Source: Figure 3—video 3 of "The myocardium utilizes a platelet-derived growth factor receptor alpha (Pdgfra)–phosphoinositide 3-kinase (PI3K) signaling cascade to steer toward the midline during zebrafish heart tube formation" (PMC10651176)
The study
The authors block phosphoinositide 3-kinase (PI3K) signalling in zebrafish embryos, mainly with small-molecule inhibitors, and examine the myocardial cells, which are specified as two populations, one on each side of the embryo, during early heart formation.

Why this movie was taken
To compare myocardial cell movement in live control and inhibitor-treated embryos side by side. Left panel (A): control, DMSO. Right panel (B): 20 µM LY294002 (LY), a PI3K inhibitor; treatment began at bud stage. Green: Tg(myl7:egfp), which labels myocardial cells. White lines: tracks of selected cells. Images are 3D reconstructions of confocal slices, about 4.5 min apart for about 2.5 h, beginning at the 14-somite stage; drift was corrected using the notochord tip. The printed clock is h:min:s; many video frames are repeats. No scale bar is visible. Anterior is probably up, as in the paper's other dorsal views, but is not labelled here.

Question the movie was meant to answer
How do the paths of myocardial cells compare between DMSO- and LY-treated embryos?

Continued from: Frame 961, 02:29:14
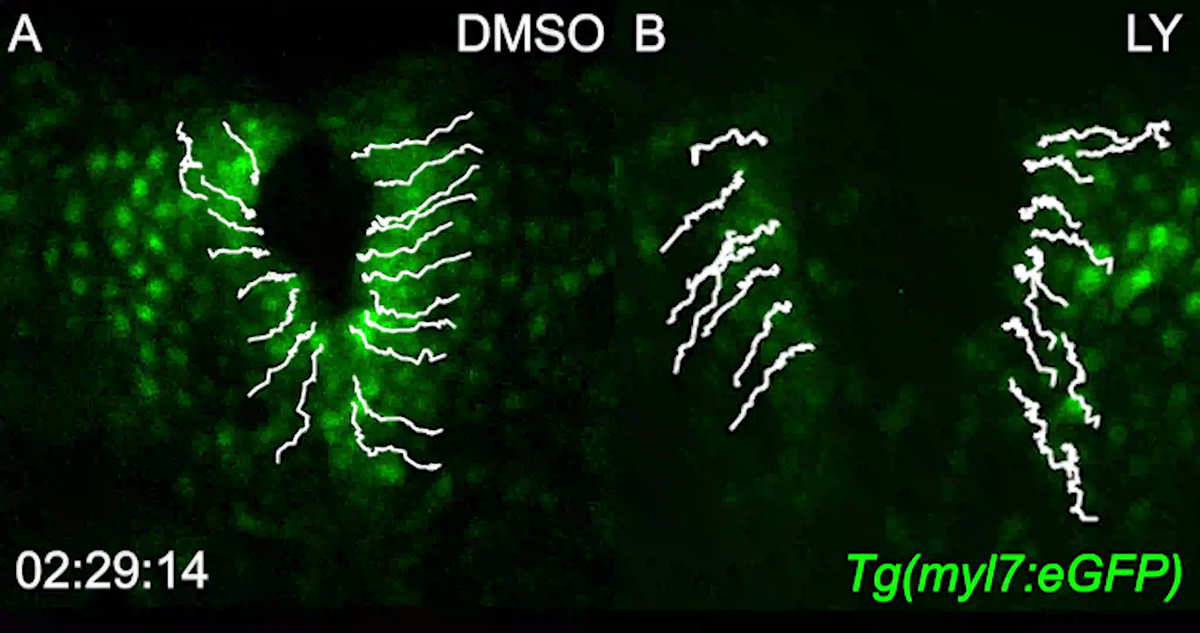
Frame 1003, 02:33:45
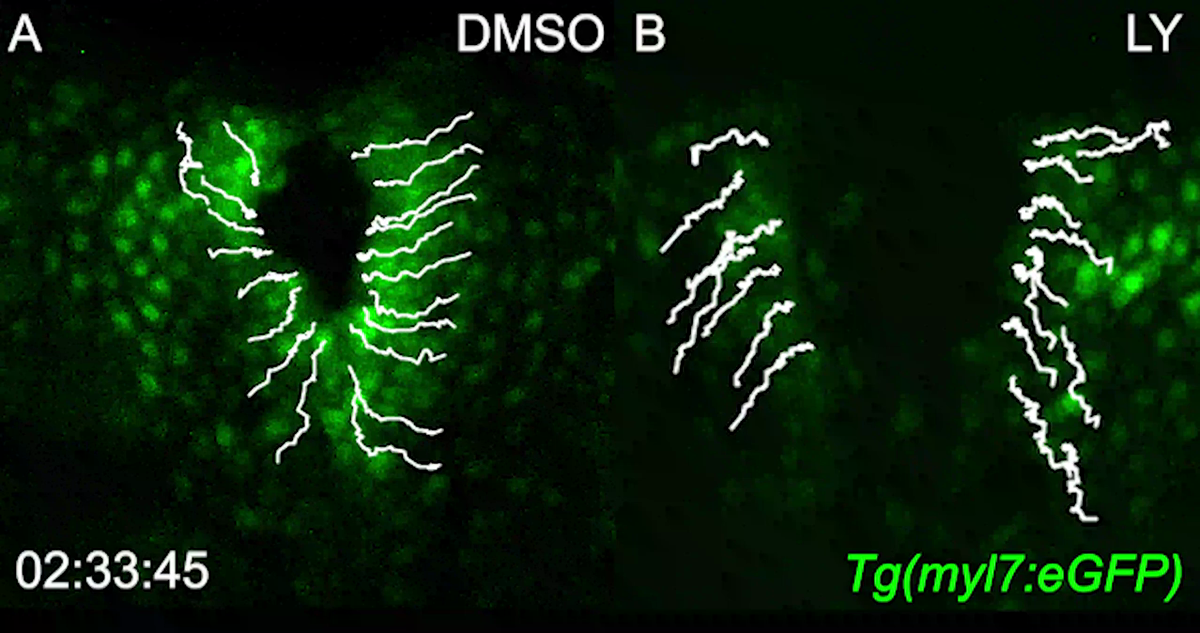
The control myocardium is still closing around its central gap, and the new gain comes anteriorly. On the formerly slower side, a rounded GFP-positive bulge now juts into the gap just ahead of the tracked anterior cells and indents its outline. Because those tracks scarcely lengthen, an untracked cell probably extended or moved inward, although one coming into the imaged depth would look similar. Faint GFP also spans the anterior rim, so the oval is nearly or fully enclosed in projection. In other zebrafish studies, the sheets meet first posteriorly and then anteriorly to complete the ring (PMC10560569, PMC5374395), and this could be the early part of that anterior step. At the posterior end, the posterior pair again moves forward and the most posterior cell opposite edges forward and medially, so all three keep turning along the closing margin.

LY-treated cells barely move; two posterior cells on the brighter side edge mainly forward and only a few others nudge. Their wide gap shows no comparable bulge of either margin, only isolated GFP-positive cells along the dimmer one, consistent with weak sheet convergence despite retained motility.

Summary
Two myl7:egfp-positive sheets begin on either side of the midline (00:04:31), and cardiac fusion normally brings them together. In the control, cells share inward headings by 00:45:13, when tracked cells on the two sides have already closed about a quarter to a third of their separation. Both sides contribute to that early gain; afterwards one side advances almost as a unit while the other nearly pauses. Posterior cells turn forward along the closing margin, on the advancing side from about 01:44. By 02:11 the sheets nearly bridge the midline posteriorly, and by 02:33:45 an oval gap remains, edged by converging cells, with faint signal spanning its anterior rim too. The separation of tracked cells has fallen by about half anteriorly and more than three quarters posteriorly. This is probably the forming cardiac ring, although cell contact was not resolved. Other work describes the same order: coherent sheet movement, then angled movement around the midline, then posterior before anterior fusion (PMC10560569).

LY-treated cells express the reporter and move, so neither myocardial identity nor motility is lost. About half of their inward movement, and more of their forward movement, occurs by 00:45:13. Later inward steps are small and scattered. Their separation falls by only about a quarter, similarly at all levels, and a wide gap remains at 02:33:45. PI3K probably helps steer and sustain medial movement. The movie cannot say whether it acts in the myocardium, the endoderm or both.

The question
The movie answers this partly: the paths clearly differ in this pair, but the size and generality of the difference remain uncertain. At 02:33:45, control paths fan in on the gap: anterior cells slant inward and backward, middle cells run mostly medially, and posterior cells run inward and forward. LY paths are more kinked and show no such fan. On the dimmer side cells move about as far forward as inward at most levels; on the brighter side anterior cells move medially but middle and posterior ones mostly forward. The difference is emerging at 00:45:13 and plain at 01:21:24 and 01:57:34. With one embryo per condition, selected cells, no scale bar, possibly unequal track sampling, and an LY panel that appears about 1.4 times more magnified, track lengths cannot be compared by eye; speed and straightness need calibrated measurement.

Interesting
1. One control sheet does nearly all the closing after 00:45, most strikingly from 01:03 to 01:34. Cells lateral to the slow edge slip posteriorly from about 01:40 to 01:57, then shift medially. This could be a real left–right difference with rotation of one sheet, or a tilted embryo. I am confident of the asymmetry here, but not of its cause. Tracking many embryos in 3D with a labelled midline, and in embryos with altered laterality, would test it.

2. Forward movement is not peculiar to LY: control posterior cells on the slower side have it from early on, and those opposite acquire it late. What LY cells lack is the matching inward, backward slant of anterior control cells. Forward movement may be a separate, less PI3K-dependent component, unmasked when medial steering weakens. Confidence is low to moderate. Tracking endoderm and myocardium together, with tissue-restricted PI3K inhibition and membrane or PIP3 reporters, could separate passive carriage from altered protrusions.

3. myl7:egfp brightens along the control margins and also along the LY margins, roughly fivefold above background on the dimmer LY side. Rising expression probably contributes in both embryos, which would mean the myocardial programme continues without normal fusion; packing and depth may add to it. The brightening is clear, its cause uncertain. A nuclear marker with a ubiquitous reference fluorophore would help.

4. Isolated GFP-positive cells cross both gaps on their own paths: one slides to a control edge by 00:31, and another reaches the dimmer LY margin by 01:53. Their identity is unknown; an endocardial or myeloid marker would test whether they are myocardial.

